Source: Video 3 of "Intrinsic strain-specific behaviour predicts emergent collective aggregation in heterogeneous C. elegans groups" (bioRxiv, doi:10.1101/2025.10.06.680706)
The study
The authors place about 40 young adult worms on a small round patch of E. coli bacteria, either all of one strain or a mixture of two strains, track them by fluorescence, and compare movement and spatial arrangement in single-strain and mixed groups. They also build a simulation model.

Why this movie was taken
It is the sample single-strain recording of CB4856, a wild isolate from Hawaii, used as a reference for the mixed groups. About 40 ± 4 Day-1 adults carry a red fluorescent marker in the pharyngeal muscle (in the head), so each short bright orange-red mark is a worm's head region; the rest of the body is unlabelled. One panel, about 19 °C. The food patch is about 10 mm across and an adult worm about 1 mm long. Such experiments were recorded at 10 frames per second for 45 min or 1 h; the label says playback is 10x speed. No clock or scale bar is printed, so the exact time span shown is unsure.

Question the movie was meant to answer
How do CB4856 worms move and arrange themselves relative to one another on food over time?

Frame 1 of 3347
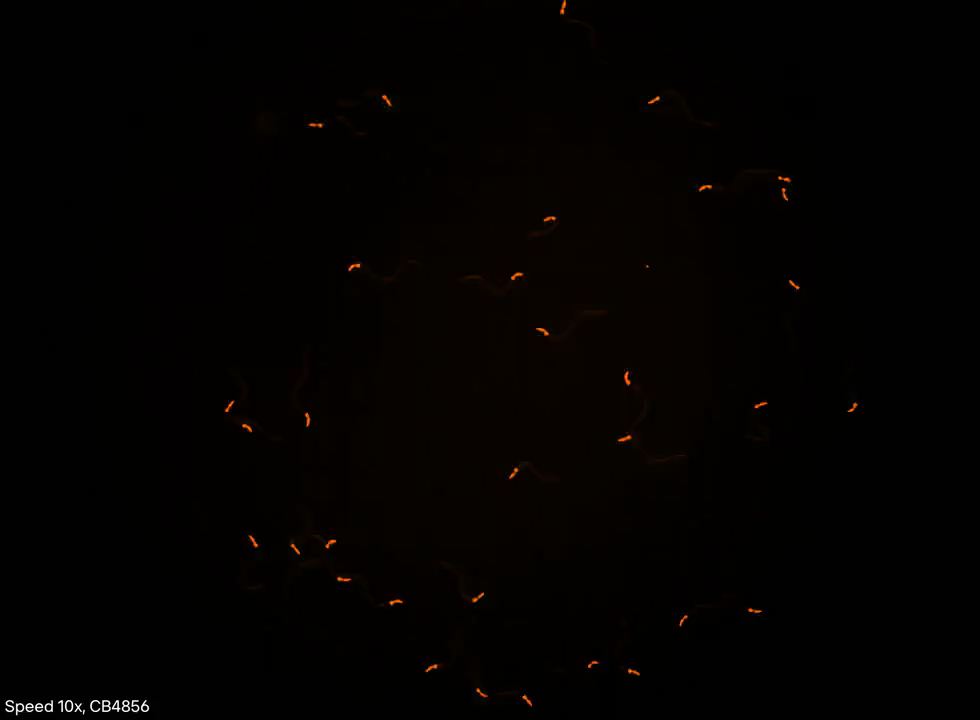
Around 40 CB4856 adults share one patch of E. coli, each crawling by dorsoventral body waves while its pharynx, a muscular pump in the head, draws in bacteria. The fluorescent marker labels that pharyngeal muscle, so it reports where each head lies, not how fast it pumps. From other work, CB4856 carries the low-activity 215F form of the neuropeptide receptor NPR-1. This leaves the output of the RMG hub neurons less inhibited; at 21% oxygen, the oxygen-sensing URX neurons tonically drive RMG and keep such worms aroused (PMC4440410). Low-NPR-1 worms typically move fast on food, avoid ambient oxygen, gather at thick lawn borders and clump. The recording will test how strongly these individual responses shape the arrangement of a single-strain group.

At this moment the worms are dispersed, not clumped. I count 33 heads; a few more worms may lie just out of view, because a 10 mm patch reaches the limits of the field. Heads are somewhat more numerous toward the outside, but only about as much as an even scatter over the patch would give, so there is no clear gathering at the border yet. Some heads lie within a body length of each other, but no large knot has formed. Faint trailing bodies hold sinusoidal bends, the posture of crawling worms; speed and direction cannot be judged from one frame.

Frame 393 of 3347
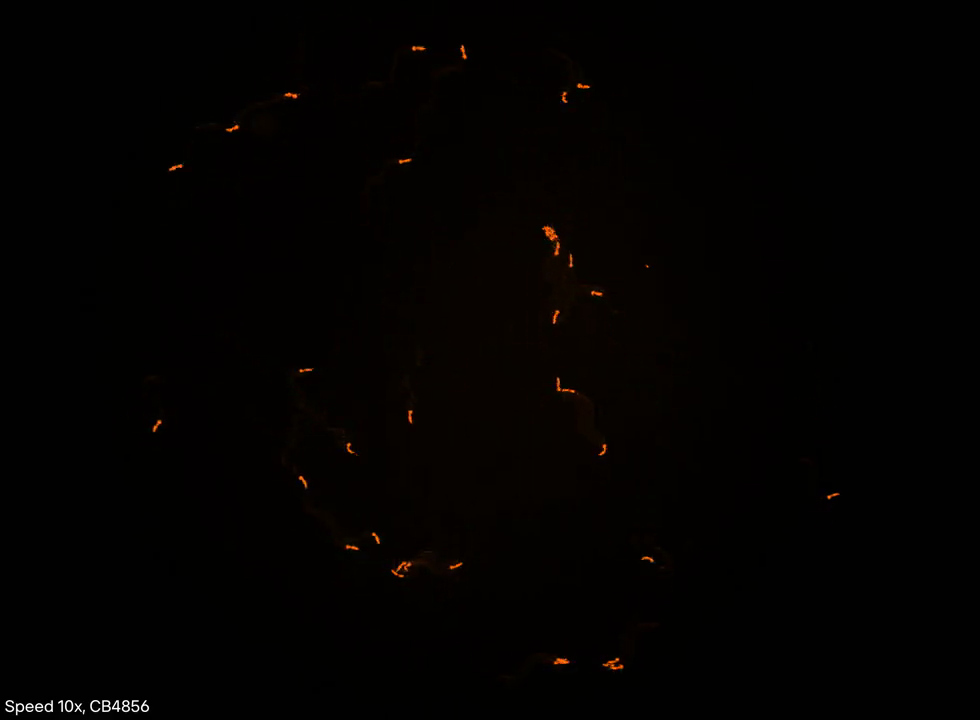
The CB4856 worms are starting to gather into small groups while most keep roaming. Outside the groups, neighbours reshuffle almost completely between sampled moments, which fits the sustained roaming on food expected of this strain. The earliest lasting groups are side-by-side bundles rather than knots. Right of centre, a few worms come to lie along one thick, faint bundle of bodies with heads at both ends and keep that place. Another bundle settles at the lower left, and a few heads gather along the lower side, near the food border. The upper interior knot comes last: heads string together there late in the interval and only now pack tightly, with about six within roughly a body length.

Probably a worm that meets others slows, or turns back on leaving. In npr-1 mutants at similar numbers, slowing among neighbours, reversing at the cluster edge and moving toward neighbours were enough to build clusters in a model, and ascaroside pheromones seemed to matter little (PMC6522220). Touch and a local fall in oxygen are candidate cues; chance crossings could explain some pairs. Most of these sites lie more than 1 mm inside the patch, which weakens the border as the main organiser: contact with other worms may matter at least as much.

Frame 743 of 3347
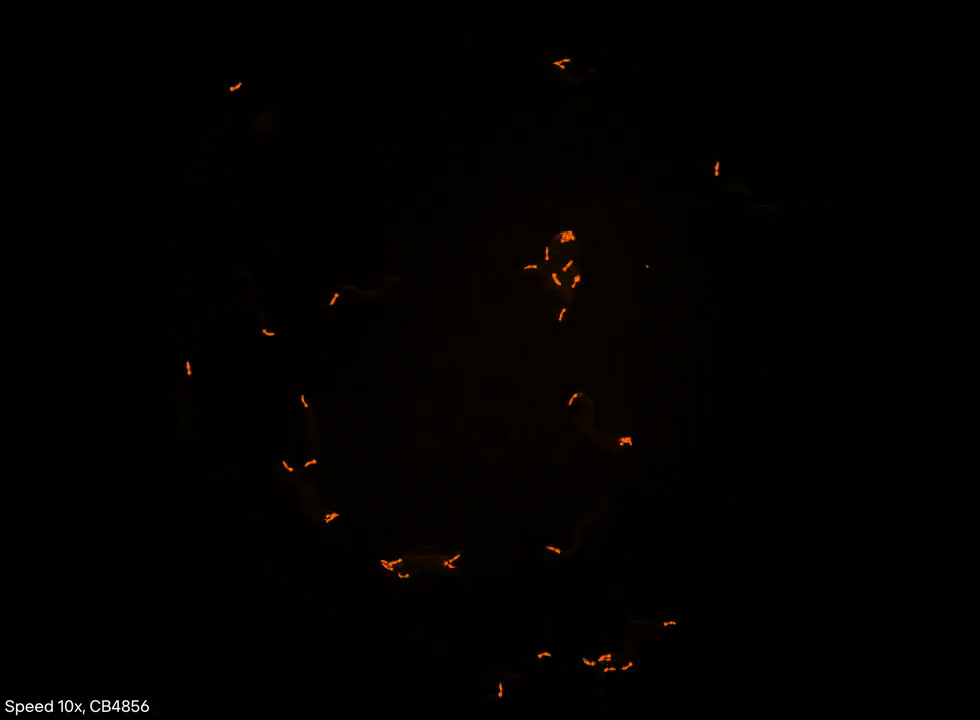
The CB4856 worms now hold their groups in place, with movement continuing within and between them. The upper interior knot survives the whole interval while its pharynges keep rearranging, from a tight bundle to heads fanned out within about a body length, so these worms are turning and probing rather than resting. Groups right of centre, along the lower left and near the lower side also stay at their sites, though head numbers at each vary, so membership may be exchanging. High on the patch, two worms stay almost head to head at one spot all interval, so a site can be kept without a crowd.

In the lower-left group, pharynges sit at both ends of a faint bundle of bodies, suggesting worms lying side by side, some facing opposite ways. Such contact would sustain touch, and perhaps a slight local fall in oxygen, favouring reversals that bring a departing worm back. Thicker bacteria at these sites could hold worms too, and probably suit the motionless upper pair best.

Several worms still roam alone, and others string along a lasting curve on the left, perhaps a lawn margin or shared track. Aggregation thus looks stable in place but partial.

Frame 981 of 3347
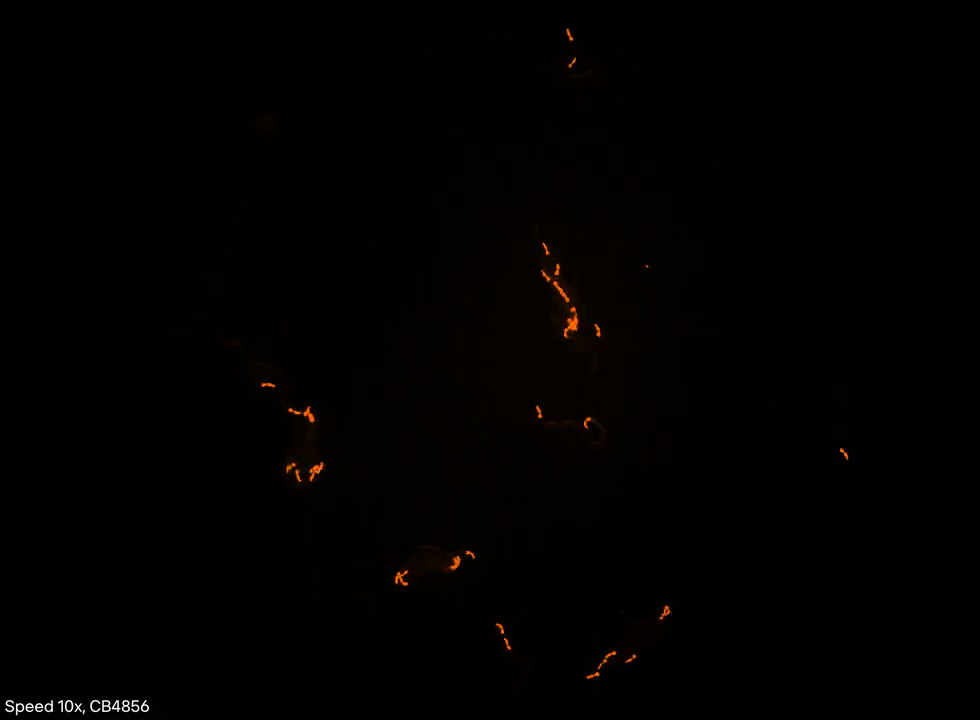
The CB4856 worms are drawing further into groups, and those groups prove to be mobile. On the left, the loosely strung worms close up into one compact clump, with pharynges crowded at both ends about a body length apart. The curve there therefore looks more like a clump forming than the lawn margin or shared track I suggested. Lone roamers become fewer, probably because groups capture them, although overlapping heads make counting unreliable.

The upper group first packs its heads together, then draws out into a file, and its densest point shifts about a body length toward the worms below. I would therefore soften "stable in place" for this group. Worms probably follow or slide along neighbours while touch and locally low oxygen keep them together; moving off depleted bacteria could also contribute.

The lower-left bundle stays put while its heads rearrange. Right of centre, worms string out between groups and then thin to about two, one tightly curled, so this association is weaker.

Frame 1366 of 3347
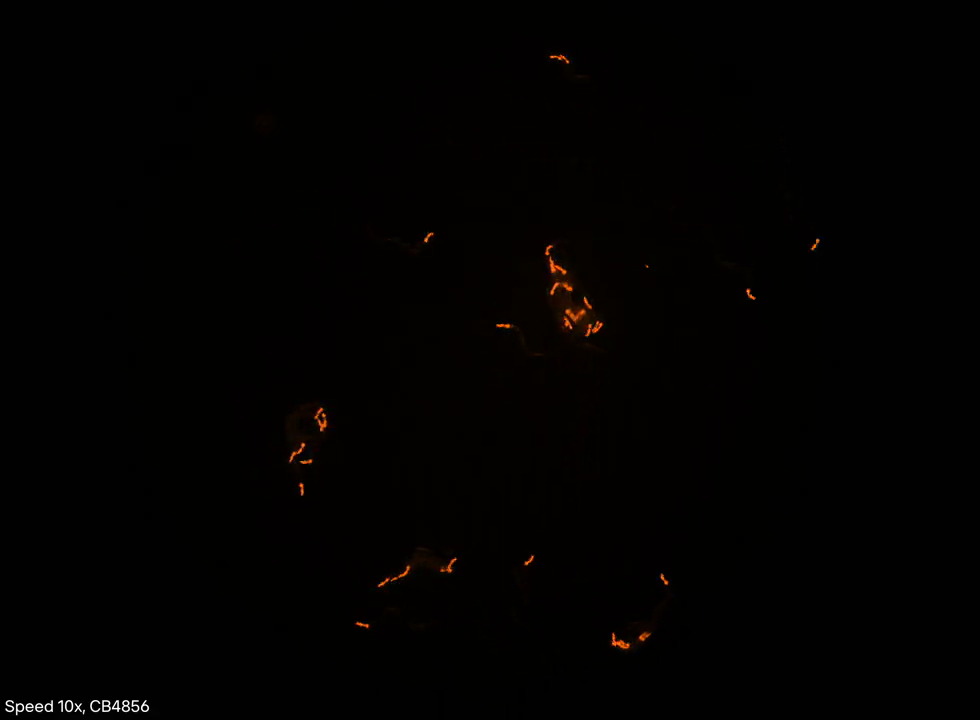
The CB4856 worms keep adding to the upper clump, which grows from about 12 to about 17 heads while the other main groups persist. It condenses from a file into a compact clump, its pharynges spread around a faint mass of bodies, and it holds its site, so the drift I described earlier does not continue. The left and lower-left groups also stay, their heads repeatedly regrouping at either end, and the lower-right worms bunch up.

Solitary heads appear well outside the groups, first on the left and later on the right, but only about four worms are clearly alone at any time, as before, so the fall in roamers lasts. Some of them probably left clumps, though no departure can be followed. In low-NPR-1 worms, ambient oxygen acting through URX and RMG keeps a lone worm aroused and moving (PMC4440410), which probably brings it to another group, where neighbours slow it.

Below the upper clump, probably one worm lingers alone until late in the interval, suggesting that food or individual dwelling can also hold a worm without neighbours.

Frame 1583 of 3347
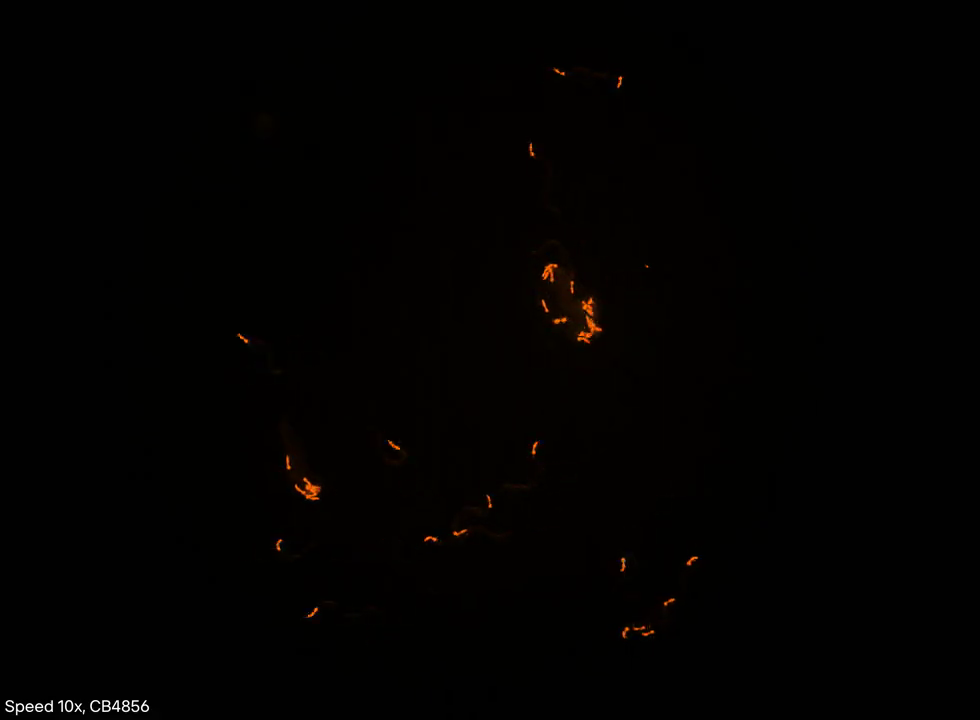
The CB4856 worms now show that group stability differs: the largest clump holds together while a smaller one falls apart. The lower-left worms first pack their heads tightly, then loosen over the middle of the interval, string out into a loose file and do not regroup, so the persistence I described does not extend to this group. The lower-right worms also loosen late.

The upper clump keeps its site and its 16 or so heads, its pharynges massing at the lower end before fanning out again around the faint bodies. The left clump's heads shift mostly to its lower end, so its worms now probably lie side by side facing the same way, unlike the earlier two-ended arrangement.

In a large clump a worm probably has more neighbours to slow it and to turn it back at the edge; in a small group, a few departures weaken the cue for the rest. An oxygen rise at the rim may help, although calculations from other work suggest that the oxygen gradient around a clump is shallow (PMC6522220). Local food depletion could also have dispersed the lower-left worms. More lone worms now travel between groups.

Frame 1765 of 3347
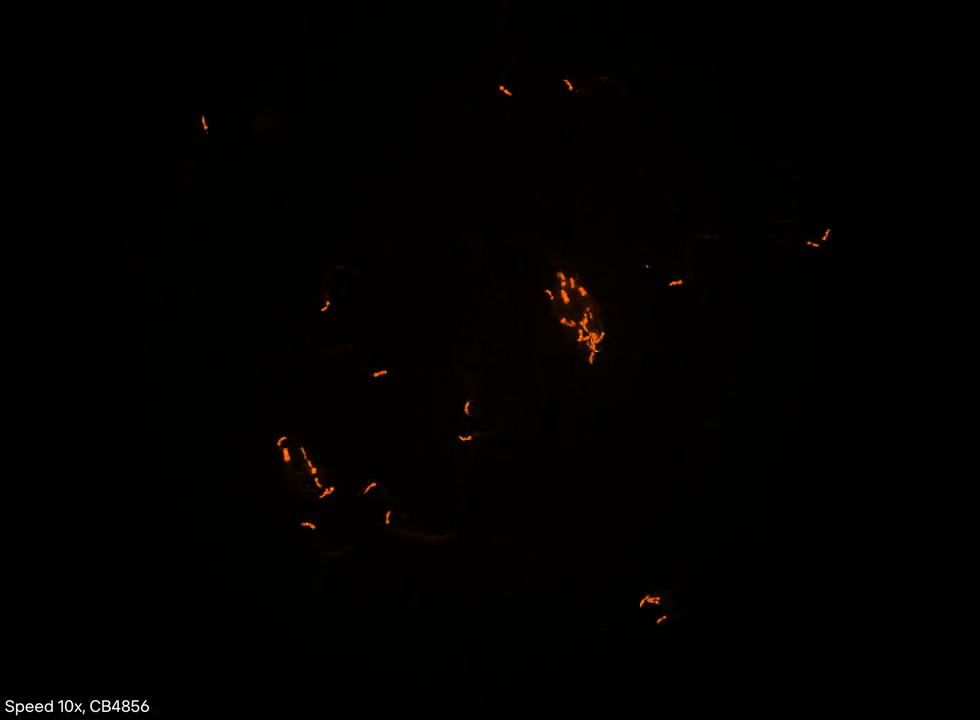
The CB4856 worms keep two large clumps while small associations dissolve, strengthening the link between group size and persistence. The upper clump holds its site and still grows, from about 16 to about 21 heads, as its pharynges alternately crowd at the lower end and spread around the faint body mass. In the left clump, heads leave their packed lower end, appear at both ends, then line one flank, so the same-way alignment I inferred was temporary.

The lower-left file shrinks to two or three worms, with pharynges at both ends of faint bodies, and persists until this remnant finally separates. High on the patch, the pair that had kept one spot for so long draws apart and its worms join the roamers. The lower-right group also thins to about four closely spaced heads. Lone worms roughly double in number and spread widely; on the far right two or three come close, yet no clump forms.

Probably a brief contact gives too little cue to hold fast-moving worms, whereas a large clump's many neighbours favour slowing and turning back. Local bacterial depletion could also loosen small groups and end the pair's dwelling, and heads outside may simply follow the lawn edge, which is not visible itself.

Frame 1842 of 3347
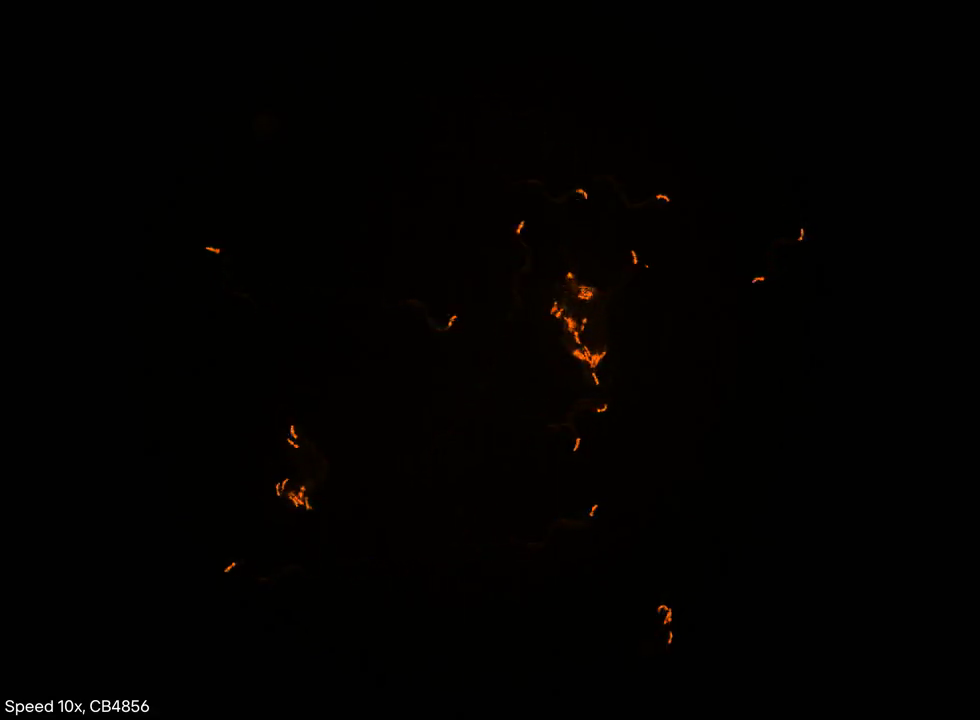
The CB4856 worms keep both large clumps, and each behaves as a deformable group of active worms. The upper clump stretches downward into a file of heads, then draws back into a more compact mass at the same site, so its worms can spread without the group breaking up. The file grows partly from outside: three worms meet in the gap below, tangle briefly, and one of them probably moves up and joins the clump's lower tip, while two stay just beneath it with their bodies side by side. In the left clump, pharynges curve around a faint mass of bodies, then crowd at its lower end with two left at the upper. Probably the worms slide along one another, heads turning back at the rim.

Contact does not always capture a worm. One roamer passes close along the upper clump's flank and continues beyond it, while several lone heads end up nearby, arriving or leaving. The lower-right trio strings out and closes up again, and two far-right worms stay loosely associated. I would therefore soften the size rule: small groups can persist, perhaps held by local food or the lawn edge.

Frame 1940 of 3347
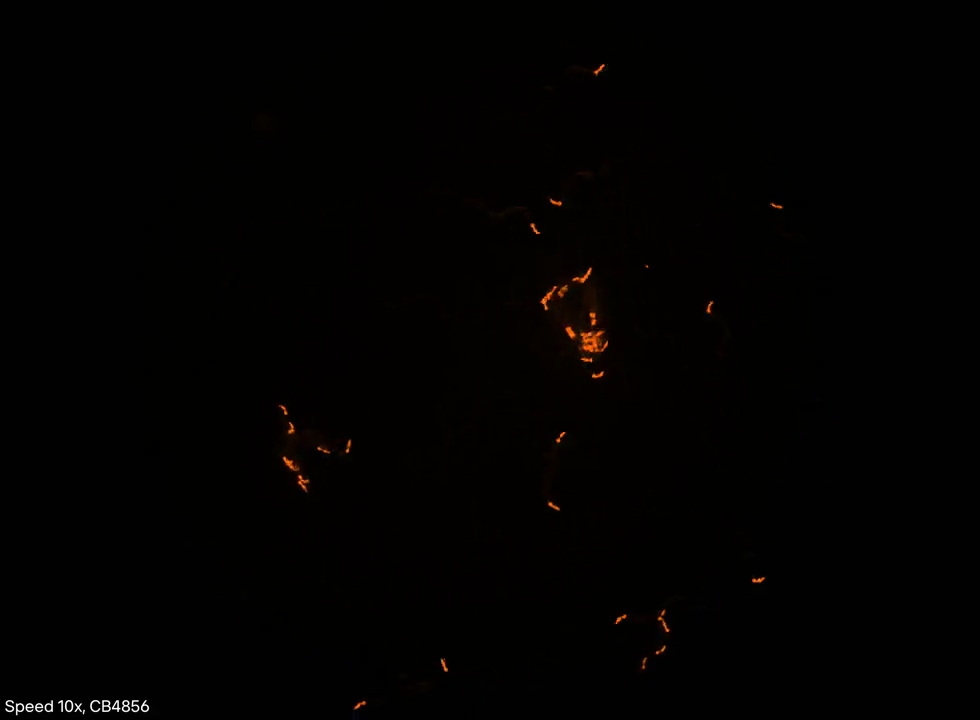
The CB4856 worms continue to recruit into the upper clump, and here a probable joining can be followed. A lone worm approaches from the left, its head reaches the clump's flank with its faint body trailing behind, and it then becomes indistinguishable from the rest. The clump stretches into a file, then shortens and opens around a central body mass, with pharynges at both ends. Contact and low oxygen probably favour turning back rather than stopping movement. Another roamer crosses from the far left to just above this clump.

Below it, two pharynges stay at opposite ends of a faint body track, probably an antiparallel pair that persists while shifting slowly downward. Touch may therefore hold even two worms, though shared food could too. The left clump's heads spread into short files, so it is loosening.

Late on, roamers line a broad arc from the far right to the lower side, and more heads gather around the lower-right group. The arc probably marks the thick, oxygen-poor lawn border, reviving its importance alongside contact.

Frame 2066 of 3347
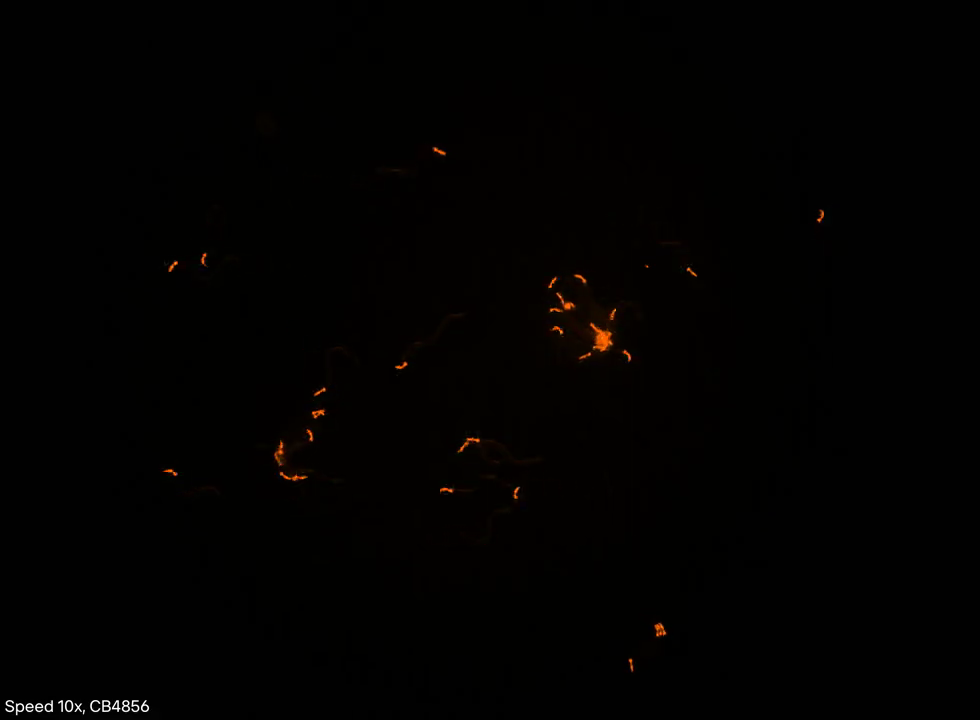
The CB4856 worms redistribute between groups while the largest clump persists. The upper clump keeps its site: its pharynges remain densely packed at the lower end, while those at the upper end repeatedly open and close around the faint bodies, probably as worms turn back from oxygen-richer surroundings.

The antiparallel pair below it meets a third worm, then separates, so touch alone held it only briefly. Roamers increase between the upper and left clumps, and the left clump reshapes into a loose crescent rather than dispersing. Late on, two worms align their heads with bodies trailing the same way, and two more end up nearby, perhaps a new group starting.

The lower-right group thins to about three tightly packed heads plus one just below, which barely shift while roamers cross the patch. These worms are probably dwelling on good food, with contact contributing. The roamers' arc has emptied, so my reading of it as the lawn border is less secure.

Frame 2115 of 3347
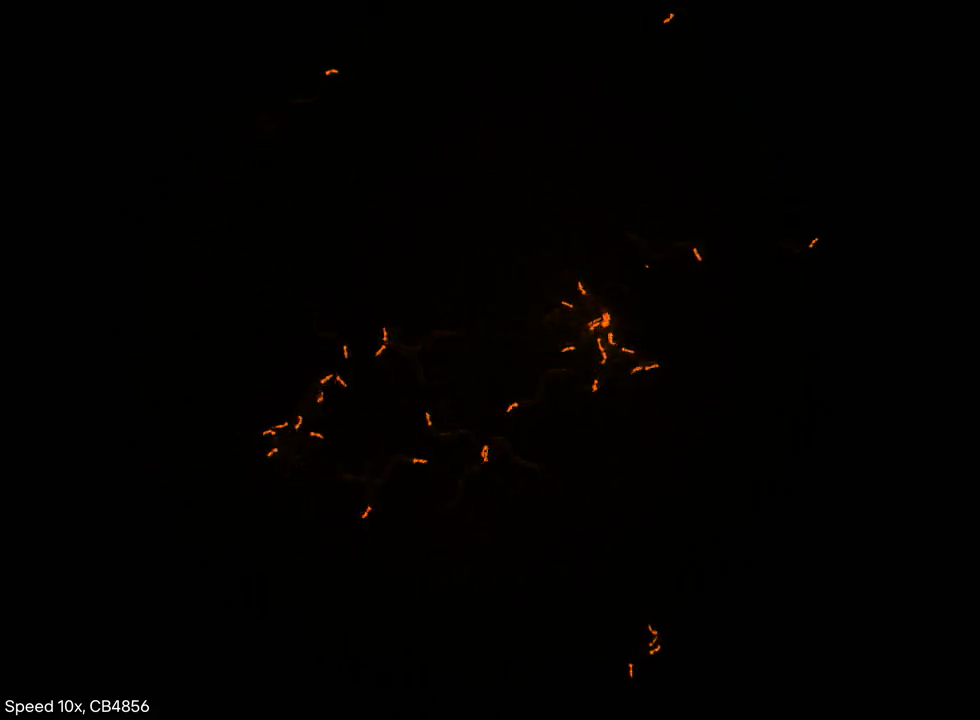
The CB4856 worms now exchange between groups as the upper clump loosens. Its tightly packed lower heads first stretch into a file, then spread apart. Two probable departures can be followed, which earlier I could not do. One head leaves the left flank with its body trailing back toward the clump, crosses the gap steadily and ends beside another head near the left group. A second sets off later toward the middle worms.

A worm that clears the clump probably meets higher oxygen, and URX input keeps it moving fast until touch or lower oxygen slows it. Depleted bacteria beneath the long-lived clump could also push worms out.

The middle worms remain a loose association of a few heads, gaining neighbours late, so a new group is possible but not yet compact. The left crescent opens into a scattered string. The lower-right worms stay at their site throughout, spreading only slightly at the end, which still suits dwelling on food.

